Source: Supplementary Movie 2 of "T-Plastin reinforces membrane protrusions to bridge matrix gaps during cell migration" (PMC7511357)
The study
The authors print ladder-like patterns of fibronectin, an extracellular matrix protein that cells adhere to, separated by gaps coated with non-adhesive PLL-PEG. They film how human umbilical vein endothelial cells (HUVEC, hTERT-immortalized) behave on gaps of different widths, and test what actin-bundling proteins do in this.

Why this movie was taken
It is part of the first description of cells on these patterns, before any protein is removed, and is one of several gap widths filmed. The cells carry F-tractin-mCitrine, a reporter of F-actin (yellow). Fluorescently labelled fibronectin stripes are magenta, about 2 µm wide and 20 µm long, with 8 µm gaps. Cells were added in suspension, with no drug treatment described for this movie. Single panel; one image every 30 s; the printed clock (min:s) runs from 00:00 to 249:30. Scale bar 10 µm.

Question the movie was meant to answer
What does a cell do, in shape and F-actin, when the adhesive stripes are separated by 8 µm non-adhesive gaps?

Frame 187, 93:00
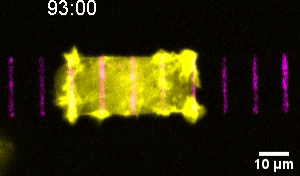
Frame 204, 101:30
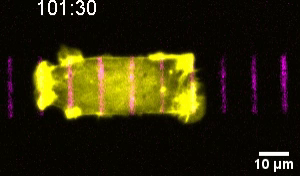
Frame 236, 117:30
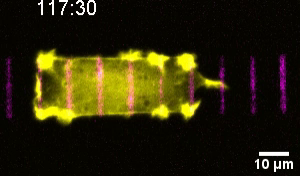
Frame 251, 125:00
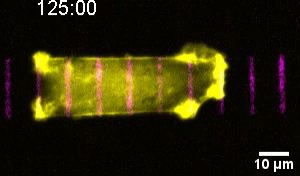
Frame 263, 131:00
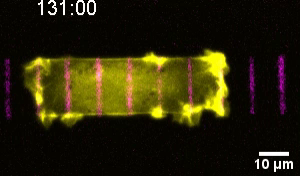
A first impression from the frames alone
Spikes reach farther than 10 µm, so reach alone may not limit gap crossing. Seen: the spike toward the seventh stripe crosses the 8 µm gap and about 2 µm stripe, then overshoots by about 4 µm at 114:30. At 121:00 a spike of roughly 10 µm or more points sideways over PLL-PEG. In the companion 10 µm-gap movie cited in the summary, a cell stayed on one stripe for four hours. Inference: if cells there make similar spikes, the barrier near 10 µm lies in stabilising contact, surviving retraction, or filling membrane behind the spike. The number of spikes reaching that far may also fall steeply with length.

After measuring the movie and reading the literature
Long spikes appear, but not on wider gaps
One cell stepping across 8 µm gaps between sticky stripes occasionally threw out actin spikes longer than 10 µm, but the one filmed cell facing 10 µm gaps showed no detectable spikes and only bubbled in place, so these spikes cannot tell us what stops that cell.

No available film can test what stops cells at 10 µm gaps: there is one normal cell at 8 µm and one at 10 µm, and no film of a spread normal cell facing a 10 µm gap.

The spikes themselves are real. In frame 230 a thin actin process from the sixth stripe runs about 13 µm, passing the next stripe by about 3 µm. It falls back, thickens and becomes a foot by about frames 238-242. The second spike, 11-12 µm in frame 243 only, points off the end of the ladder, so it says nothing about contact with a next stripe. Such lengths are rare: 38, 17, 7 and 3 of 232 frames have a process of at least 4, 6, 8 and 10 µm, with frame 230 undercounted.

The first reader's argument needs similar spikes on 10 µm gaps. In that movie, none of at least 4 µm was found in 487 frames, with a detector that recovers added spikes of moderate brightness but misses faint ones. The edge of the cell never reaches the neighbouring stripe in 424 frames, though it comes within 1 µm in 12. So no touch is seen that could fail to hold.

I favour a difference of state, at about 60%. The 10 µm cell blebs on one stripe throughout. A T-Plastin knockout cell on 8 µm gaps also blebs on one stripe for about 80 minutes, turns smooth, puts a broad finger on the next stripe, and then makes visible spikes. Its three early detector hits are colour bleed from a stripe; later frames show real spikes. Stills of a normal 12 µm cell show blebs too. The cause, whether weak adhesion or strong contractility, is untested.

Several things count against this reading. A fixed normal cell is spread over four stripes at 10 µm gaps, so such gaps do not always hold cells back. The order of events comes from one knockout cell. Near misses by the blebs, and the fall of spike number with length, leave limited reach as a fair rival, about 22%. In platelets, the widest gap crossed was close to filopodium length.

The source paper already reports filopodia at 6-8 µm and blebs at 10-16 µm, and shows that tension, contractility and adhesion affect bridging at 4-8 µm. What is left is a few spike lengths and one bleb-to-finger sequence. The observation stands; the inference drawn from it does not.

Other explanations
1. Reach limits as a probability, about 22%. For: spike-frames fall 38, 17, 7, 3 with length; the 10 µm cell's edge stops short in 424 of 424 frames; platelets cross gaps only about as wide as a filopodium is long. Against: does not explain the absence of even 4 µm spikes.
2. First reader's model (spikes reach, but contact, survival or filling fails), about 10% for the filmed cell. For: 11-13 µm spikes exist at 8 µm spacing and can retract. Against: no spike and no edge contact in the 10 µm movie, which meets the reader's own refuting condition, in 1 cell. It stays open for WT cells that do spread on 10 µm gaps, such as the one in Fig. S4a.
3. Spikes in the 10 µm cell too dim, brief or out of plane, about 7%. For: detector floor and unequal display contrast. Against: the same sampling shows them in the main movie.
4. Image artefact, about 1%: the spikes are continuous, tapered and joined to the cell.

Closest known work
Nearest: PMC7511357 (source, opened in long passages): same cells and movies, filopodia at 6-8 µm, blebs at 10-16 µm. Left as new here: lengths of a few spikes in one cell, and the order bleb, smooth, finger, spikes in one KO cell.
PMC3197646 (opened, passages): platelets on stripes 0.5-20 µm apart span at most 4-5 µm; filopodia 3.1±0.8 µm (n=28); authors suggest filopodial extension may set the limit. Same question, other cell type, opposite suggestion to the first reader's.
PMC4167701 (opened, passages): fibroblast filopodial adhesions mature only beside a cycling lamellipodium; relevant to touch becoming foot, but on continuous fibronectin.
PMC7357833 (search listing only): gap avoidance on fibronectin lines. PMC6414319 (search listing only): dynamic blebbing as a bottleneck to stem-cell attachment.

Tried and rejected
Two earlier spike detectors: the first broke faint spikes and gave long false hits (those in the KO 4 µm movie checked); the second missed known spikes. Only the third is used. Its late main-movie hits (frame 461 on) were dropped because of a second cell and a trailing tail. Its KO hits at frames 13, 18 and 19 were checked and are stripe colour bleed; the hit at 173 is doubtful. A check's five frames with reach >=11 µm in the 10 µm cell looked like possible touches; remeasured, none reaches the stripe edge. One loose hit in the 4 µm WT movie (frame 9) was not followed up. '10 µm is an absolute limit' is rejected by Fig. S4a.

